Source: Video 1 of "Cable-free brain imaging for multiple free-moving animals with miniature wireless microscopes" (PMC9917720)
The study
The authors build a 2.7 g head-mounted wireless fluorescence microscope (wScope) that sends live video by analog radio, and test it in mice by imaging blood vessels and neurons in the cortex.

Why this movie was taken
It is the first neuron-imaging test of the device, before recordings from two mice at once. Cortical neurons of a mouse (wild-type C57BL/6 is the stated strain) were given an AAV carrying the calcium sensor GCaMP6m under the synapsin promoter. The single greyscale panel shows one-photon wide-field GCaMP fluorescence (blue LED excitation, green emission); brighter means higher calcium. The sensor runs at 25 frames per second, but many frames in this file are repeats and playback speed is not stated. The field of view is given as about 700-750 by 450 µm; there is no scale bar or clock. The exact cortical area, any stimulus, and whether the mouse was moving are not stated for this movie.

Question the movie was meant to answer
What GCaMP signals can be seen with this microscope, where in the field, and how do they change over time?

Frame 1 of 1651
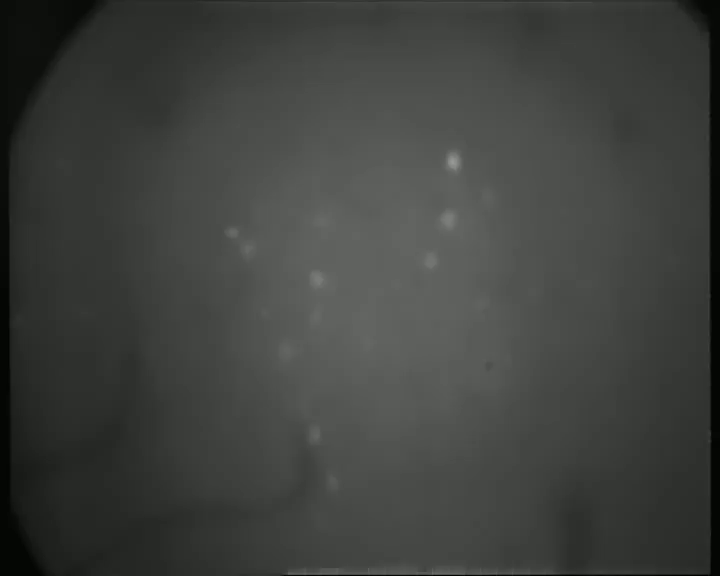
The system is a patch of living mouse cortex in which AAV has made neurons produce GCaMP6m under the neuron-selective synapsin promoter. When such a neuron fires, voltage-gated channels admit calcium, which binds the sensor's calmodulin domain and raises its fluorescence. From other work, GCaMP6m rises within a few hundred milliseconds of spiking and fades over roughly a second, so it gives a smoothed report of firing rather than single spikes. The movie will probe which cells change their calcium, when, and whether they do so together.

At this moment about ten neurons stand out as compact spots, roughly 15 µm across by the stated field width, as expected for cell bodies. They are scattered through the central cortex, brightest in a short row of three, with fainter, blurred ones probably lying deeper. The diffuse glow around them probably combines labelled dendrites and axons, out-of-focus cells and tissue autofluorescence. Blood vessels cross the lower cortex as dark, curving bands, because haemoglobin absorbs the light and blood carries no sensor; two somata lie beside one of them.

One frame cannot say who is firing: a bright soma may be active, or simply rich in sensor or well focused. Only changes over time will separate these.

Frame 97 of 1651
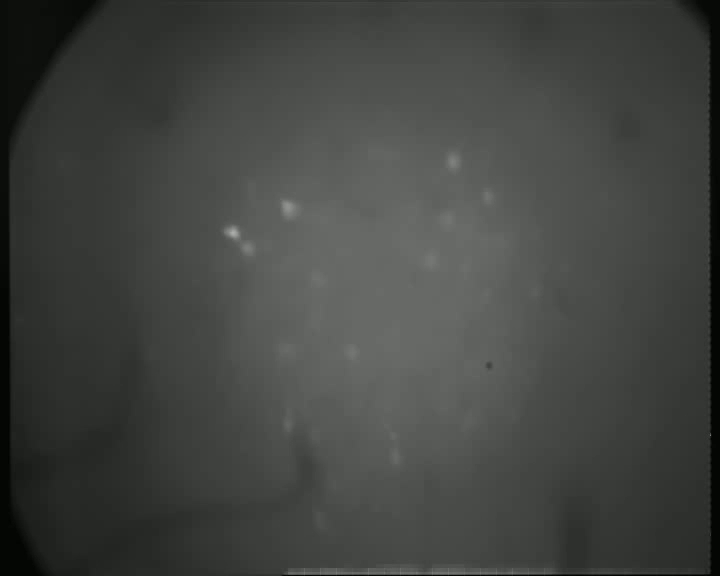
Cortical activity shifts to a different set of neurons. Early in the interval several somata gain calcium within about 15 frames of each other: first a cell not visible before, with dimmer cells in the central cortex and beside the vessel, then its neighbours, a side-by-side pair. They then fade slowly or stay raised, a fast-rise, slow-fall pattern that fits a burst of spikes, with calcium entering faster than the cells pump it out and GCaMP6m releases it. Shared input probably recruits them. Tissue equally far from the pair's outer cell on its other sides barely brightens, so scattered light does not explain the inner cell's rise.

Meanwhile all three cells of the bright row and the central soma dim to about half or less, and the two earlier cells by the vessel end dimmer too, the one at the bend after a brief small rise. At least part of their starting glow was therefore probably calcium from earlier firing. The vessels hold their position while neurons change in opposite directions, so a focus shift alone is unlikely to explain this.

A thin streak, possibly a dendrite, appears early in the lower cortex, and a spot at its lower end brightens at the end. A soma near the top of the row also begins to rise, so recruitment continues.

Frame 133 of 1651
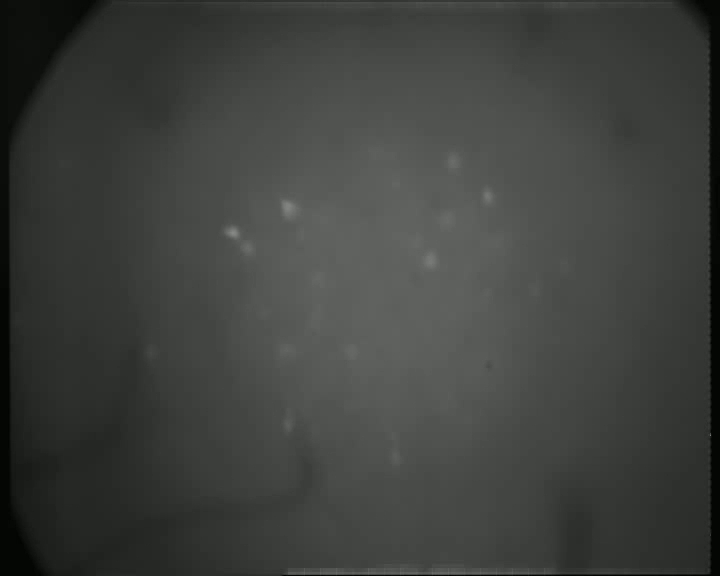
Cortical firing keeps moving from cell to cell, now one neuron at a time rather than as a group. The soma near the top of the row, which had begun to rise, brightens sharply within a few frames and then loses about a third of that calcium, as expected of a burst followed by slow clearance. Midway, a faint new soma appears beside the left-hand vessel and persists. The lowest cell of the row brightens in small steps through the interval after its earlier dimming, so that dimming was reversible, which supports falling calcium rather than bleaching.

The top cell of the row, the side-by-side pair and the pair's neighbour all fade smoothly, as expected while pumps and exchangers remove calcium. The neighbour is still bright only because its fall is slow; it shows no new rise, so it need not still be firing.

The diffuse glow also weakens, about twice as much inside the labelled patch as around it, so quieter neuropil is a better explanation than dimmer light alone. The somata that brighten against this trend are the most secure evidence of new activity.

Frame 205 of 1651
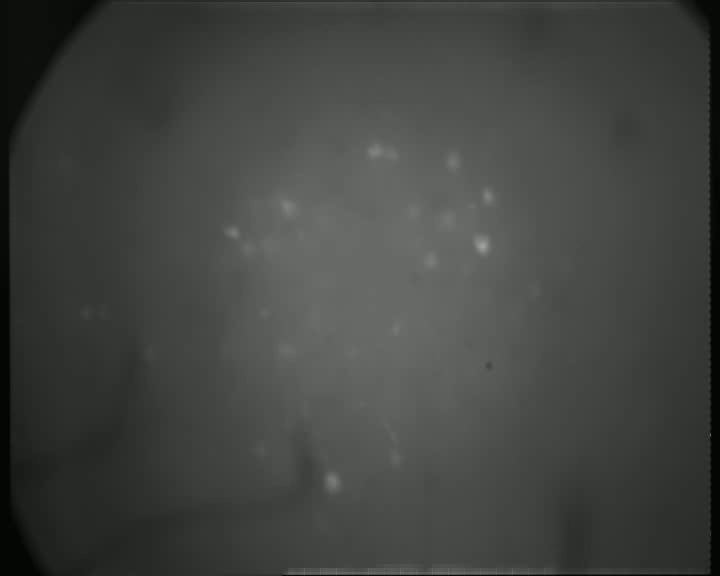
Cortical activity again passes to other neurons, with staggered onsets that fit separate inputs better than one shared burst. A soma beside the bend of the lower vessel appears first as a cell in the upper right cluster brightens; a central soma and one far to the left follow. Two touching somata at the top edge of the labelled patch rise gradually, suggesting repeated or sustained firing whose calcium entry outpaces removal. Late on, a neuron low in the right cluster goes from undetectable to the brightest of all, as a strong burst would do, while the vessel-side cell brightens a second time. The cluster's top cell roughly doubles its signal a few frames later, so its long fade was calcium loss, not bleaching.

Other cells slow down: the side-by-side pair fades, the upper vessel-side soma almost vanishes, and the pair's neighbour keeps falling to a lower plateau.

The diffuse glow recovers by the end, most on the left of the labelled patch and least outside it. That uneven rise points to calcium in the neuropil more than to brighter illumination, which would lift all parts alike.

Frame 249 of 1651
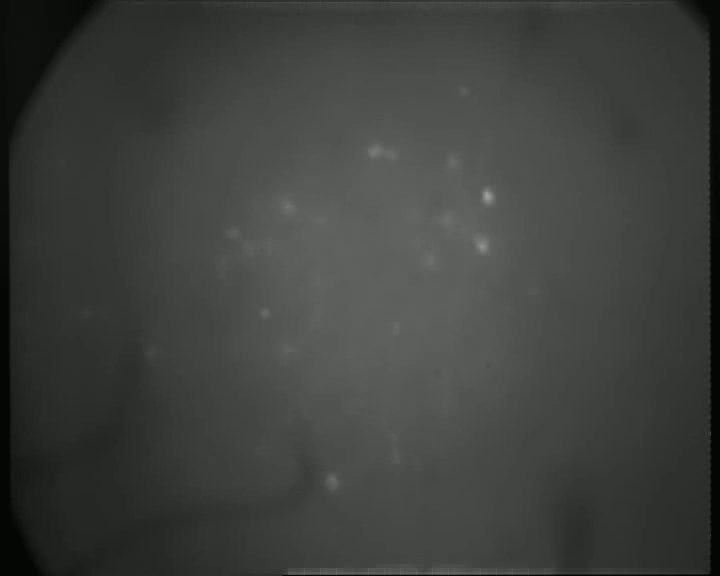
Cortical activity begins as a lull and ends with a new, nearly simultaneous recruitment. For most of the interval no neuron brightens clearly. The burst cell low in the right cluster loses calcium slowly but stays bright, which suggests slow clearance or some continued spiking. Then its neighbour just above brightens sharply and becomes the brightest cell. At about the same time a small soma left of centre strengthens, and another appears beyond the top of the right cluster. These cells lie roughly 100-250 µm apart by the stated field width, so scattered light cannot link them. Shared input may have recruited them, although a single coincidence could be chance.

Elsewhere calcium falls: the left-most bright soma of the labelled patch, the upper cell of the right cluster and the soma by the vessel bend all fade. The diffuse glow weakens again, so lower illumination or quieter neuropil may contribute to the fading, but neither explains the three rises.

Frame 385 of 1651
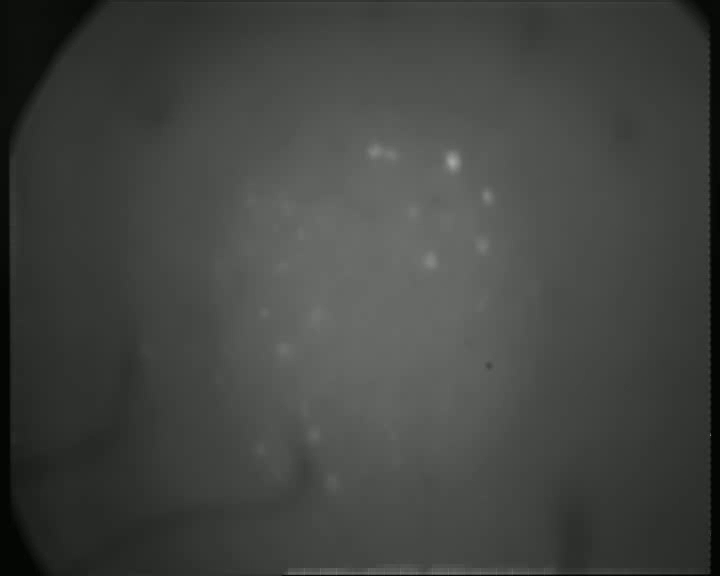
Cortical firing keeps changing hands, and the cells recruited together last time now go separate ways, so any shared input was brief or their coincidence was chance. The right cluster's former brightest neuron loses calcium gradually, as does its neighbour below, while the cell beyond the cluster fades out. The small soma left of centre dips, then brightens above its earlier level before fading, which suggests a second burst. The left of the two touching somata at the top edge doubles its signal at nearly the same moment, perhaps through shared input.

Other onsets are staggered. A central soma flares briefly first; later an elongated cell body appears at the upper end of the lower vessel. Two inner cells of the right cluster, about 50 µm apart, then brighten together in two steps, the lower one climbing to a peak before easing as clearance outpaces entry. Finally the cluster's upper cell, dim since its earlier fade, abruptly becomes brightest, so it had quietened rather than bleached.

Faint somata also emerge near the vessel and left of centre as the diffuse glow rises. The glow gains about twice as much inside the labelled patch as around it, so neuropil calcium probably contributes more than illumination.

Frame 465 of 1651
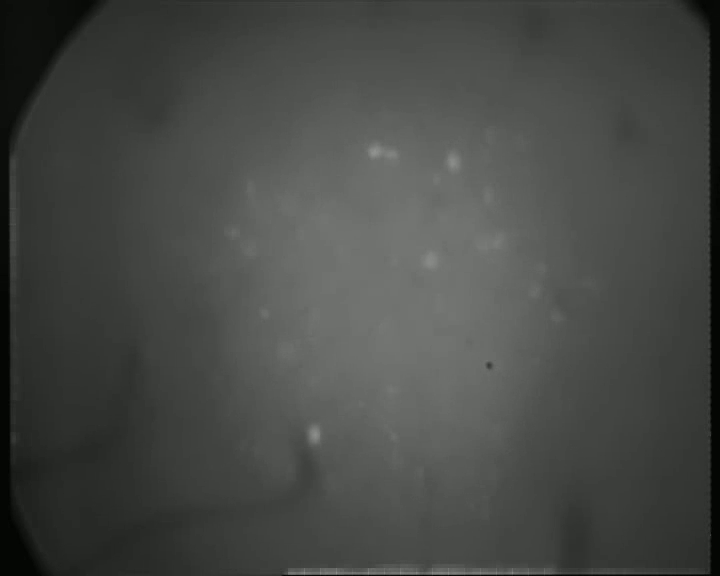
Cortical activity moves first through single neurons, then to a dispersed group. The left of the two touching somata at the top edge brightens first, and the inner cell of the right cluster strengthens. A rounder soma directly at the upper end of the lower vessel, just below the elongated cell seen there before, then goes in two steps from faint to among the brightest, as repeated bursts with slow clearance would do. The elongated cell fades meanwhile, so these are two neurons with separate timing. The small soma left of centre flares next, then eases.

Elsewhere the upper cell of the right cluster falls to a lower plateau, two cells below it lose calcium, and the soma by the vessel bend nearly disappears.

At the end, several faint somata appear on both flanks of the labelled patch, some over 300 µm apart, as the diffuse glow rises, most strongly on the right of the patch. Shared input with neuropil activity could recruit them. Brighter illumination may help reveal them, but it would not lift one side of the patch more, nor explain why other cells dim.

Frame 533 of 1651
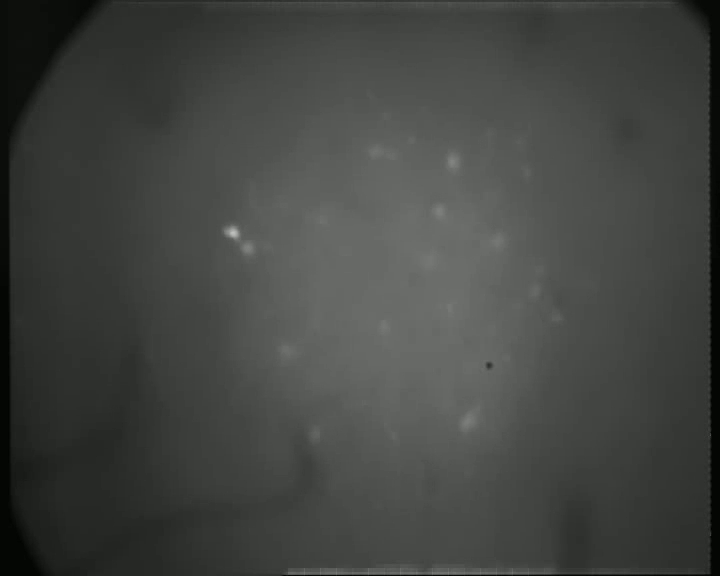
Cortical firing now concentrates in two neighbouring neurons on the left flank, about 25 µm apart. Both were among the faint somata that emerged at the end of the last interval, and both brighten sharply at the start of this one, so real calcium entry, not just brighter light, now raises their signal. The outer cell becomes the brightest in the field and steps up again about 25 frames later before easing, which suggests two bursts in quick succession with slow clearance between. Shared input may drive both. Tissue at the same distance on the outer cell's other sides barely brightens, so scattered light cannot account for the inner cell.

Recruitment then continues elsewhere, one cell at a time: a faint central soma appears, an elongated neuron low on the right rises over mid-interval and stays raised, its extension possibly a proximal dendrite, and later a soma inside the right cluster joins.

The neuron at the upper end of the lower vessel fades steadily, as slow clearance after a burst predicts. The touching somata at the top edge, the central soma bright earlier and the small soma left of centre also lose calcium, while the uppermost bright cell of the right cluster roughly holds its level after a small mid-interval rise.

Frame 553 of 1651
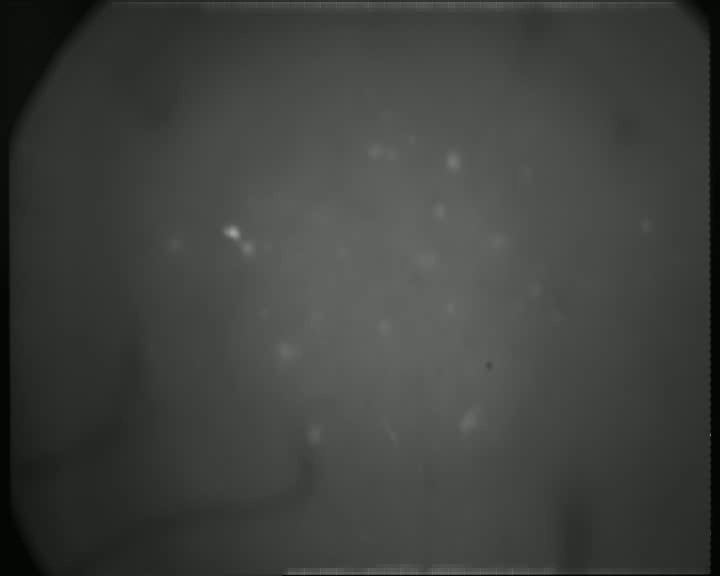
Cortical activity recruits two neurons at opposite edges of the labelled patch while most of the active centre loses calcium. About midway, a faint soma emerges beyond the bright pair on the left flank; another appears far to the right almost at once, and both strengthen to the end. They lie nearly 500 µm apart by the stated field width, so scattered light cannot link them. Shared input to dispersed cells could, but so could chance, or a small focus change favouring the periphery.

A thin process low in the patch also becomes clearer, probably a dendrite or axon taking up calcium, at about the site of the earlier streak. A very faint central soma joins late.

The left-flank pair still leads but eases, while the elongated neuron and several right-cluster cells dim, as calcium clearance after firing predicts. The diffuse glow falls two to three times more inside the labelled patch than outside it, so it probably reflects quieter neuropil rather than dimmer light alone; neither could explain the new onsets.

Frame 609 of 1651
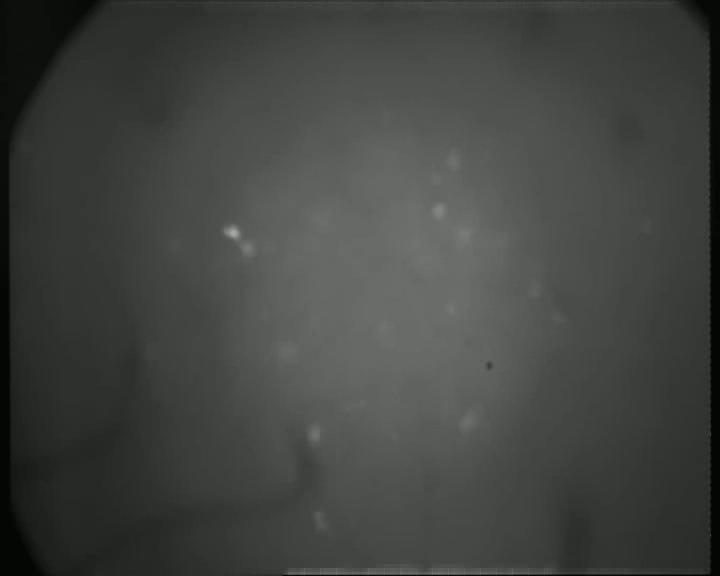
Cortical activity moves away from the edges and the top of the labelled patch, through single cells and then to a looser group near the lower vessel and the right cluster. The left-flank pair steps up again early, so it stays bright through a renewed burst rather than one long discharge. A soma beside the left-hand vessel, near where one appeared earlier, brightens next and then eases. The inner right-cluster neuron climbs over mid-interval and stays high, suggesting a burst with slow clearance or continued firing.

Late on, the soma at the upper end of the lower vessel, which had sunk further, gains calcium again as a cell about 90 µm away, across that vessel, emerges. Another right-cluster soma and faint cells on its right flank follow. Shared input may recruit some of them. The diffuse glow also rises, several times more within the labelled patch than around it, which favours neuropil activity over stronger illumination.

The touching top somata and both edge neurons fade despite that rise, so brighter light cannot explain the changes. The edge cells' parallel fading fits shared input, but also a focus change.

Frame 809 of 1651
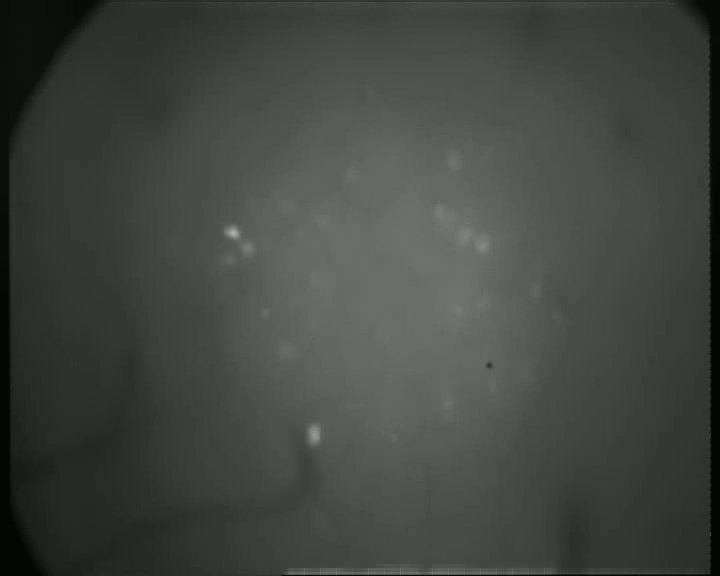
Cortical activity first recruits a dispersed group, then continues as staggered bursts. Early on, several somata left of centre gain calcium while the uppermost right-cluster cell, roughly 175 µm from the nearest of them, brightens too. Shared input could explain this timing better than scattered light. The left-of-centre cells then fade at different rates, so they do not stay coupled.

Next, an outer right-cluster neuron and a central soma appear, and the soma at the upper end of the lower vessel brightens. Shortly afterwards the left-flank pair, which had faded to under half its earlier peak, more than doubles its signal and again leads the field, while an irregular cell flares low on the right.

All of these lose calcium through mid-interval. The vessel-end soma then bursts again to a higher peak, and the pair follows with another sharp rise. Both therefore stay bright by repeated bursts with slow clearance in between, not by one sustained discharge.

Late on, faint somata emerge low on the right and near the top centre, followed by a third cell beside the left-flank pair. The elongated neuron low on the right and the cell across the vessel lose calcium, so brighter illumination alone cannot explain the new rises.

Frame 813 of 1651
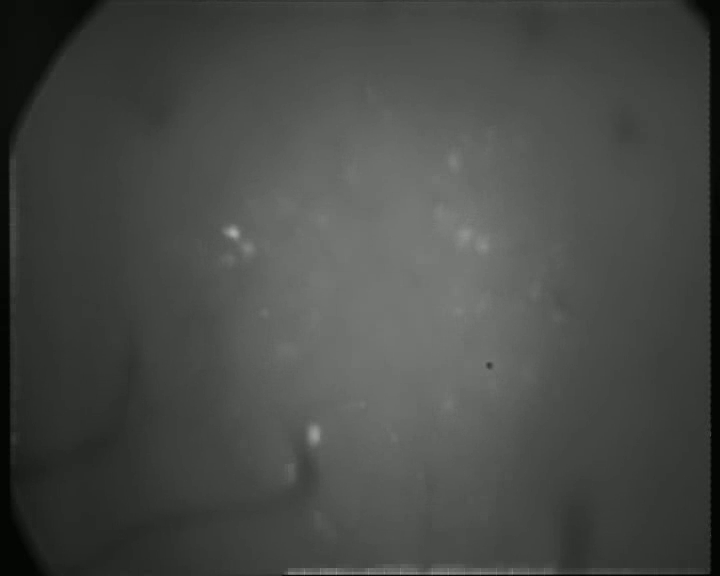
The diffuse glow rises within a few frames by up to a tenth over the labelled patch, and less in the tissue around it. This is probably a synchronous surge of calcium in the neuropil, the mesh of labelled axons and dendrites; in mouse visual cortex such neuropil signals are highly coherent over at least 200 µm (PMC5519560). Some brightening reaches the whole field, so a change in illumination may add to it.

Several somata lose contrast against this haze: the recently recruited top-centre soma and the upper inner cell of the right cluster pale but do not vanish. At the same time a small soma beside the lower vessel's bend emerges, and a thin process above and to the right of the vessel-end cell becomes visible, probably a dendrite or axon.

The vessel stands out more because the tissue around it brightens while blood carries no sensor. Bright somata keep their width and position, so a focus shift, though not excluded, is not needed. The vessel-side soma may mark a brief burst, but its brightness often follows the glow, so this is not secure. The left-flank group and vessel-end soma change little, so their calcium probably remains raised.

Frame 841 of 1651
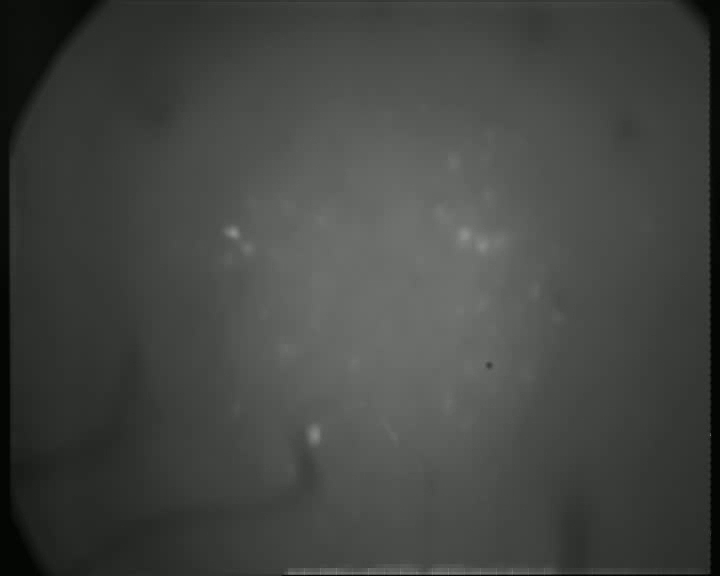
Cortical activity recruits neurons in the right cluster while the diffuse glow subsides. A small central soma emerges first. From mid-interval, one cell appears just outside the cluster's bright pair and another about 50 µm above it. The pair's inner cell stays bright, and its outer cell strengthens only at the end. These rises against a falling background suggest new calcium entry, perhaps from shared local input, although a small focus change could help reveal the faintest cells.

A thin process to the right of the vessel-end soma sharpens into an oblique line about 25 µm long, near the earlier streak. It is probably a dendrite or axon gaining calcium, but better focus could contribute.

The left-flank group dims, most clearly its third cell, and the soma by the vessel bend fades gradually until it nearly disappears. That gradual loss would fit calcium clearance, so a brief burst there remains possible, though a focus change is not excluded. The vessel-end soma stays bright, consistent with continued firing or slow clearance.

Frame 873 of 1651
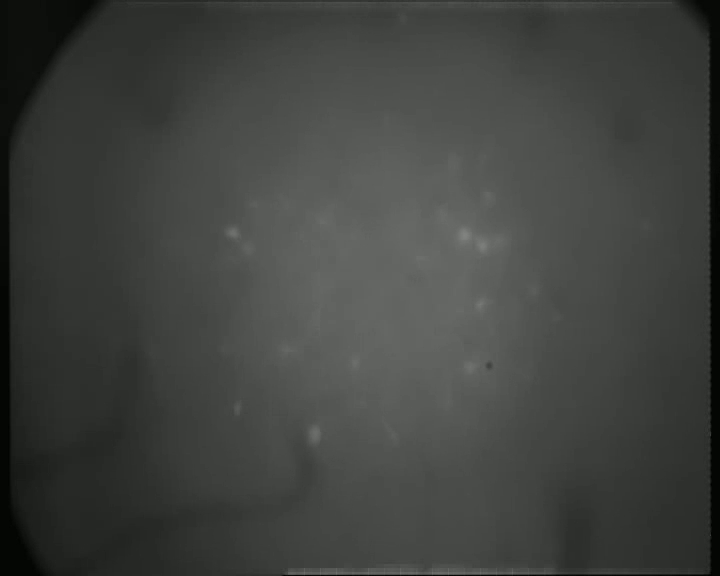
Cortical activity recruits scattered neurons one after another along the lower and right parts of the labelled patch. A soma roughly 60-70 µm below the right cluster's bright pair gains calcium first, peaks by about mid-interval and then eases, the fast-rise, slower-fall course expected of a short burst. A small soma at the patch's lower left strengthens over much the same period but stays raised. These two lie about 270 µm apart, so shared input or chance could explain the overlap, but scattered light could not. Later, another neuron about 65 µm below the first goes from faint to distinct as the first declines, suggesting separate firing rather than one common burst.

The left-flank pair and the vessel-end soma dim gradually, as do faint cells at the top of the right cluster, consistent with calcium clearance. Because the diffuse glow also weakens, lower illumination or quieter neuropil may contribute, but neither would produce the new rises. The right cluster's bright pair largely holds its level, so those cells probably keep firing or clear calcium slowly.

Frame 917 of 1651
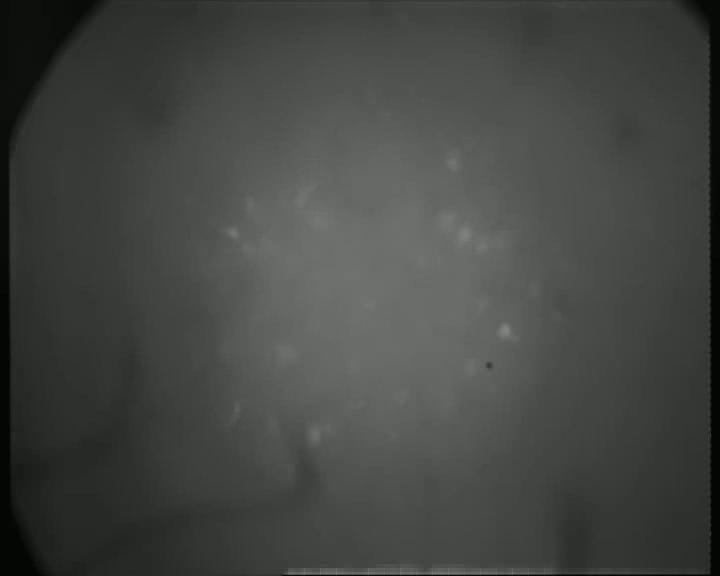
Cortical activity passes to other neurons in the right cluster while those that fired last quieten. The cluster's upper inner cell gains calcium first, becoming distinct before mid-interval and staying raised. Late on, a soma lying between the two recently active cells below the cluster goes from undetectable to among the brightest, as a strong burst would do. Both of those cells fade, so neighbours here fire at different times. At the very end, the cluster's uppermost soma brightens too, perhaps through shared input, though its onset is later.

Above left of centre, a slanted process about 25 µm long appears within a few frames, just as the bright soma starts to rise, and then holds its level. It is probably a dendrite taking up calcium.

The diffuse glow rises from mid-interval, most on the left of the labelled patch and least outside it, so neuropil activity is more likely than brighter illumination. The vessel looks clearer because the surrounding tissue brightens; the tissue itself moves by less than 1 µm, so a focus shift is possible but not needed. The abrupt bright soma is the most secure new activity.

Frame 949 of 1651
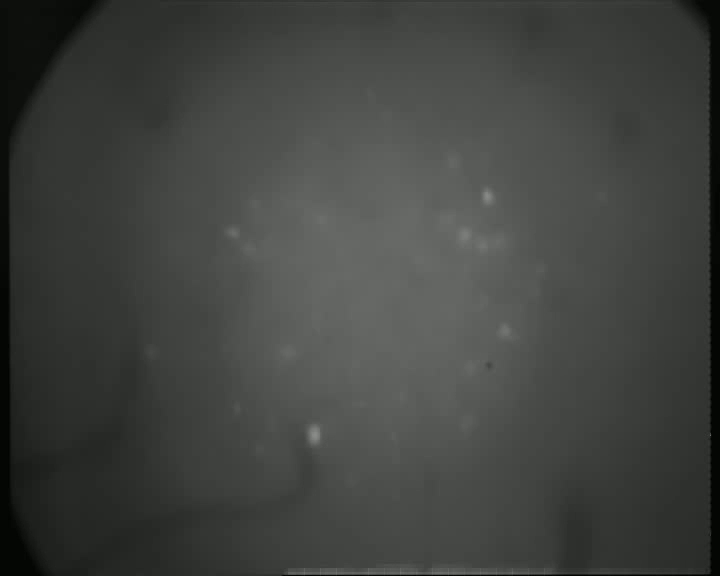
Cortical activity now shows two strong, separate bursts about 300 µm apart. The soma at the upper end of the lower vessel, which had been losing calcium, brightens abruptly first and becomes the brightest cell, then loses about a third of its peak, as a renewed burst followed by clearance would do. A right-cluster neuron about 45 µm above the bright inner cell rises faintly before mid-interval, then jumps late and stays high. The delay argues against one shared burst.

Faint somata also emerge beside the left-hand vessel and low on the right, probably from weaker firing. The tissue shifts sideways by about 1 µm for a few frames as the first burst begins, so slight brain movement could help reveal the faintest cells, but not a several-fold rise.

The cluster's uppermost soma and upper inner cell dim, the former after its brief rise, and the neuron below the cluster fades gradually, consistent with calcium clearance. The slanted process also fades out, through clearance or defocus. The diffuse glow falls late, mostly inside the labelled patch, so quieter neuropil may add to the dimming, but it does not explain the two bursts.

